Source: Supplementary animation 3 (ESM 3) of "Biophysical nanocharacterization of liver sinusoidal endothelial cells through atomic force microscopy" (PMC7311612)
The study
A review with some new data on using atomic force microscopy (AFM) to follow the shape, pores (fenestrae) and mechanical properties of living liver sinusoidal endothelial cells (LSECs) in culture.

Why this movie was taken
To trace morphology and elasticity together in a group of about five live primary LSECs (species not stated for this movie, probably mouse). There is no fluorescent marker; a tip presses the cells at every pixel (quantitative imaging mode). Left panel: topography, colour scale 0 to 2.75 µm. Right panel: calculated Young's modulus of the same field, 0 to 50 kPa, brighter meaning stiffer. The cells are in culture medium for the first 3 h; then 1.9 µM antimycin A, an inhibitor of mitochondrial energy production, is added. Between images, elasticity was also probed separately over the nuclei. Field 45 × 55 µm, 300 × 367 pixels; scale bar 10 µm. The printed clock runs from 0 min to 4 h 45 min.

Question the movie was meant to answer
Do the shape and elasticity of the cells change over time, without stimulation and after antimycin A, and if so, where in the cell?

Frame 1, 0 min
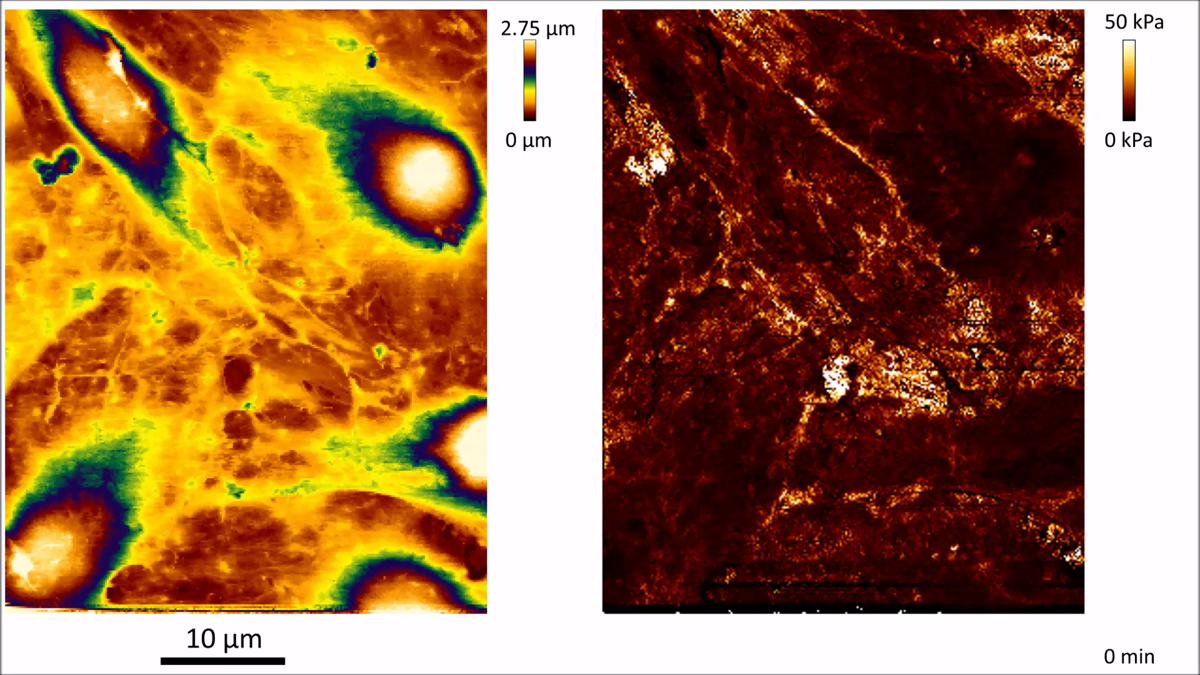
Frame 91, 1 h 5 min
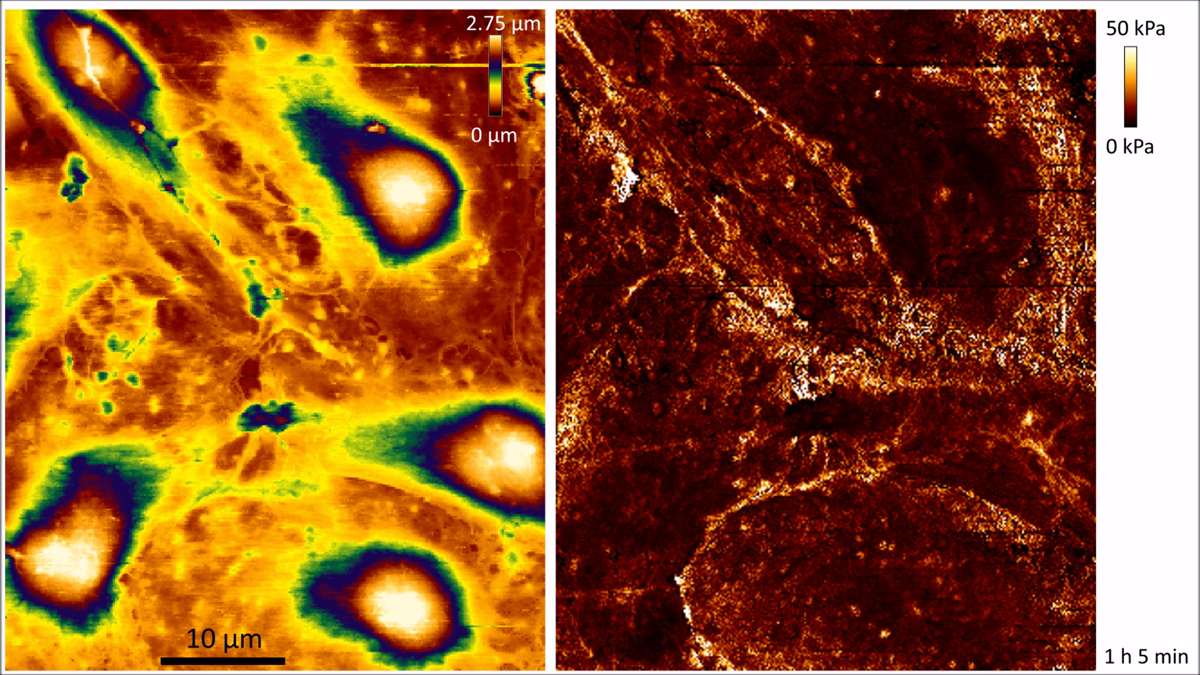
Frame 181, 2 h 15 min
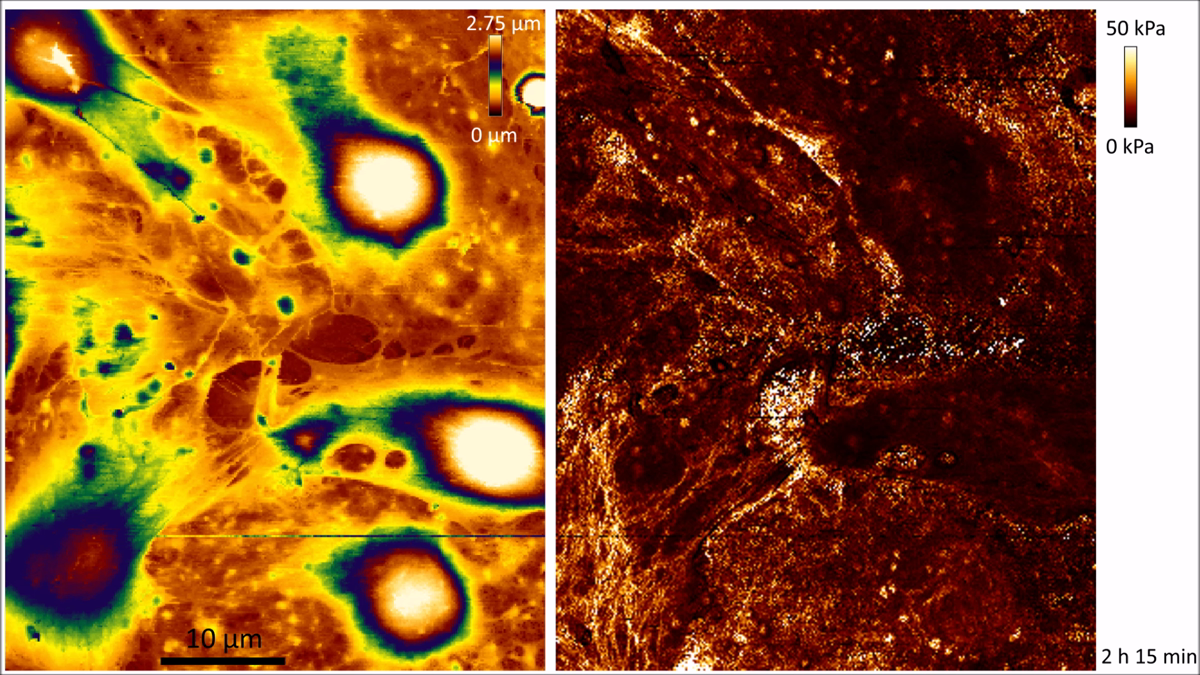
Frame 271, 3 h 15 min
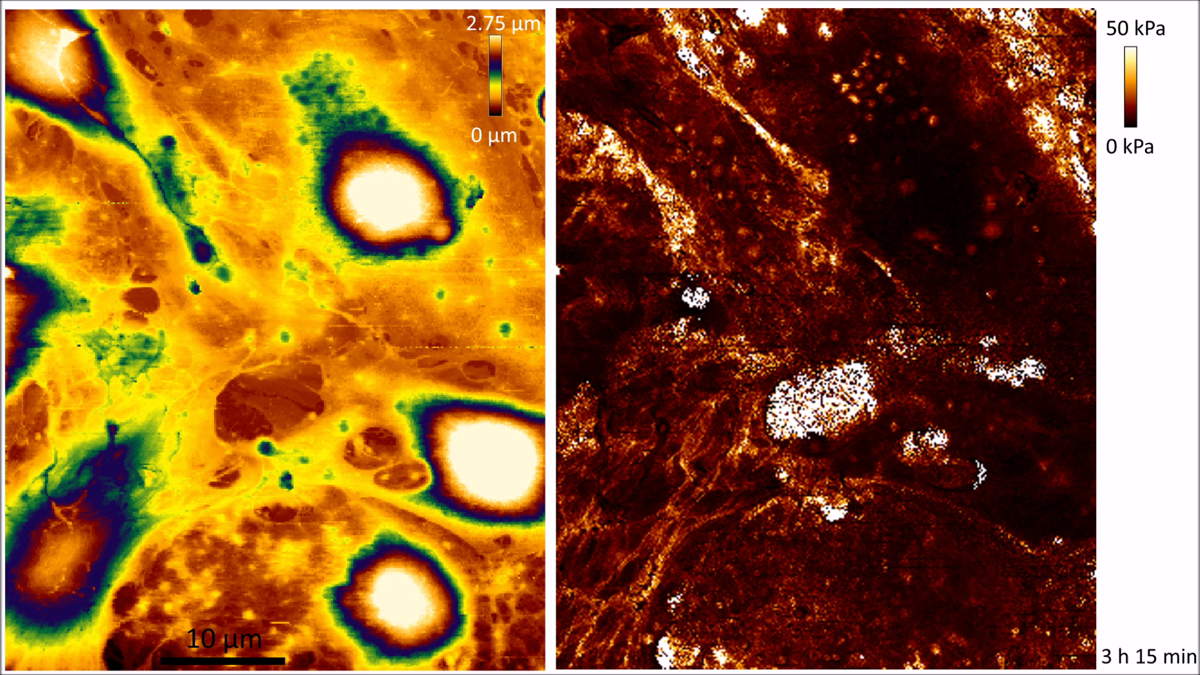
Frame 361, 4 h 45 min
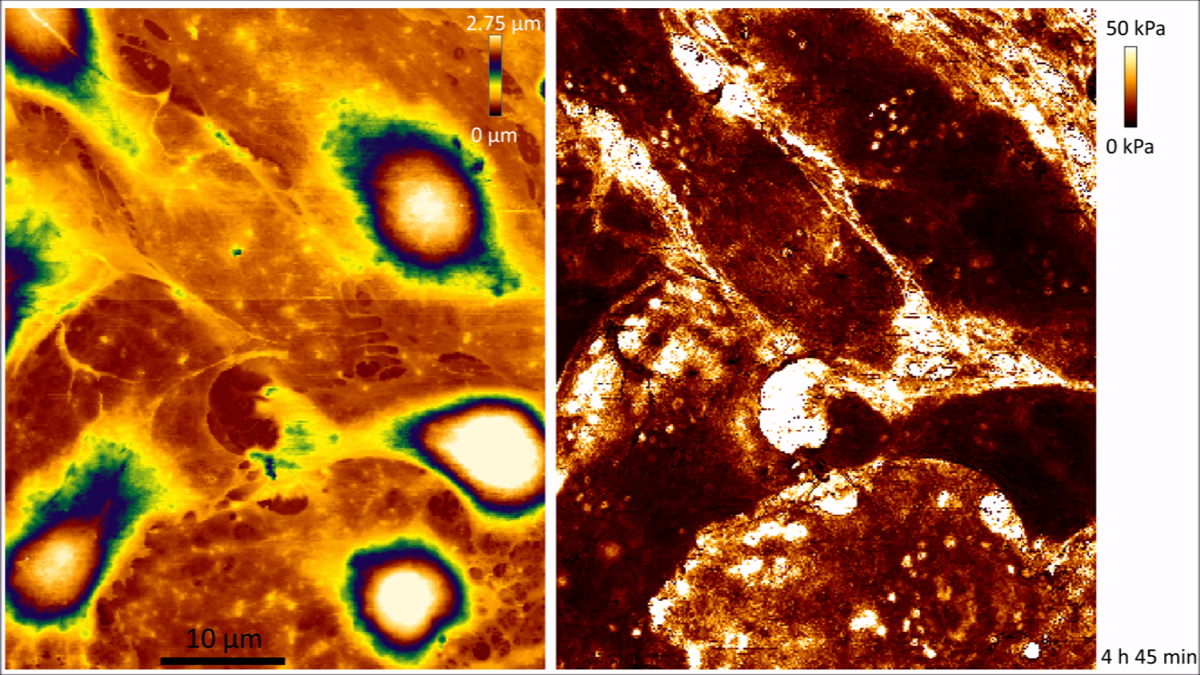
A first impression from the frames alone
Thin sheet that read soft at 0 min reads very stiff, in rounded micrometre-sized islands, at 4 h 45 min. Seen: at 0 min both regions contain many thin patches in topography but have low modulus. By 4 h 45 min they hold saturated, rounded and partly merging islands, while neighbouring thicker cytoplasm stays soft. Known: a rigid dish raises apparent modulus under thin cytoplasm, and antimycin has been reported to remove fenestrae. Inference: thinness alone cannot explain the change if similarly low patches read soft earlier. The sheet may first have been held slightly off the dish, over fluid or on a soft perforated skeleton, and then settled onto it, so the rounded islands would be collapsed sieve plates or new tight contacts. Cortical stiffening is the main alternative.

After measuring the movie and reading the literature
Stiff islands in thin cells may be glass
After the drug, very stiff-looking islands appear in two thin cell sheets, and 15 of 20 of them lie within 70 nm of the level of the gaps between cells, so the probe may be feeling the glass dish; real stiffening is not excluded and a sheet settling onto the dish was not tested.

What cannot be tested comes first. The movie has one field, four maps before antimycin and one after, without raw force curves, force records or an untreated map of equal age. Cause and mechanism stay inferred.

The observation is mostly right. Area above 40 kPa rises from under 2 % to 13 % in the left sheet and 10.5 % in the lowest cell, while thick cytoplasm stays near 6 kPa. Height alone, read through the earlier maps, predicts 6-10 kPa where 15-16 is seen. It is not shown to be the same sheet at constant height: both boxes read lower at 4 h 45 than at 3 h 15, and the cells moved.

The islands lie low. In the two regions 15 of 20 are within 70 nm of the floor of the main gap and 19 of 20 are lower than their surroundings. That compares with 40-50 nm sieve plates measured by the same laboratory. Most have gradual edges, so they look like very thin sheet; only 3 of 11 in the lowest cell are as sharp as the main gap. Untreated cells in Figure 5a show similar bright patches, some labelled gaps.

Were such places truly soft before? Sharp, flat holes reading at least 30 kPa number 1 of 30 in the first three maps, 4 of 6 at 3 h 15 and 4 of 5 at 4 h 45. The shift in holes therefore began before the drug. One hole at gap level read 2.7 kPa at 2 h 15. If these holes are bare glass, early softness near the dish is unreliable. If thin veils cross them, it may be real.

Several results go against glass contact. Three of six hand-picked pre-drug gaps already read 44-47 kPa. Outside the two regions, 23 of 30 saturated patches lie more than 100 nm up, so borders and fibrous bands need another cause, probably the stiffening the authors report. A finite-thickness cone model gives only about 8 kPa, so saturation needs true contact, a failed fit (a 50 nm contact-point error can change modulus tenfold) or real stiffening.

For these islands I give glass felt through very thin sheet about 50 %, real stiffening 33 %, settling of a lifted sheet 10 %, other 7 %. The source paper prints this image in Figure 6a and states peripheral stiffening, without analysing islands or thickness. What remains is a caution: refit curves with contact points and image a matched untreated field before reading this map as stiffness.

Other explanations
1. Real stiffening after antimycin, the authors' reading: about 33 % for these islands, and the better reading for the fibrous bands and borders. For: 23 of 30 patches outside the two regions saturate above 100 nm; matched-height excess. Against: thick cytoplasm and nuclei unchanged, single post-drug image, no parallel control.
2. A sheet held off the dish settles onto it, the first reader's idea: about 10 %. For: displayed height fell from 3 h 15 to 4 h 45 in both boxes; most islands have gradual edges, as a continuous sheet would. Against: its premise needs earlier low places to be reliably soft, and a sharp-edged hole at gap level (0.243 um) read 2.7 kPa while a neighbour with a higher floor (0.283) read 22. Only one such strongly soft hole was hand-picked (1 of 6); a lifted thin veil across it is not excluded. Cell-dish distance was not measured.
3. Lipid droplets and others: about 7 %. Authors' arrowheads mark small perinuclear dots; 19 of 20 islands are depressions.

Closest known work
Nearest: PMC7311612 (opened), same data; reports peripheral stiffening after antimycin and prints the islands. Left as new: only the island-versus-height counts and the caution they imply.
PMC5554186 (opened at passages): same laboratory; bright pixels are glass felt in pores, sieve plates 40-50 nm high, antimycin closes pores in 60 min; no modulus islands after antimycin in passages read.
PMC4759531 (opened at passages): thin samples on rigid support need a cone bottom-effect correction; 50 nm contact-point error can change modulus tenfold; gels and fibroblasts.
PMC12781066 (opened at passages): later LSEC study uses the stiffness map only as glass/cell contrast and for tip sharpness; different perturbation.
PMC8473804 and PMC9456121 (opened at passages): defenestration by antimycin listed, gaps under other drugs; no settling in passages read.
PMC12342840 (search result only): oxidative stress including rotenone stiffens cancer cell cortex; supports rival 1 elsewhere.

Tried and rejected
Thinness alone with one stable map: rejected, earlier tables underpredict. Global modulus rescaling: rejected, thick cytoplasm stays 5-6 kPa. Finite-thickness cone model as a full explanation: reaches only about 8 kPa. Glass contact for every bright patch: rejected, 23 of 30 patches outside the two regions are above 100 nm. Open gaps for most islands: not supported by edge gradients. First height decoding was ambiguous between two colour-bar lobes; redone. At 0 min the lower-left nucleus was not fully masked and the lowest-cell box was shifted. Scale-bar pixels near y 360 ignored. Gap-floor reference is one central gap, so tilt of tens of nm is possible across the field.

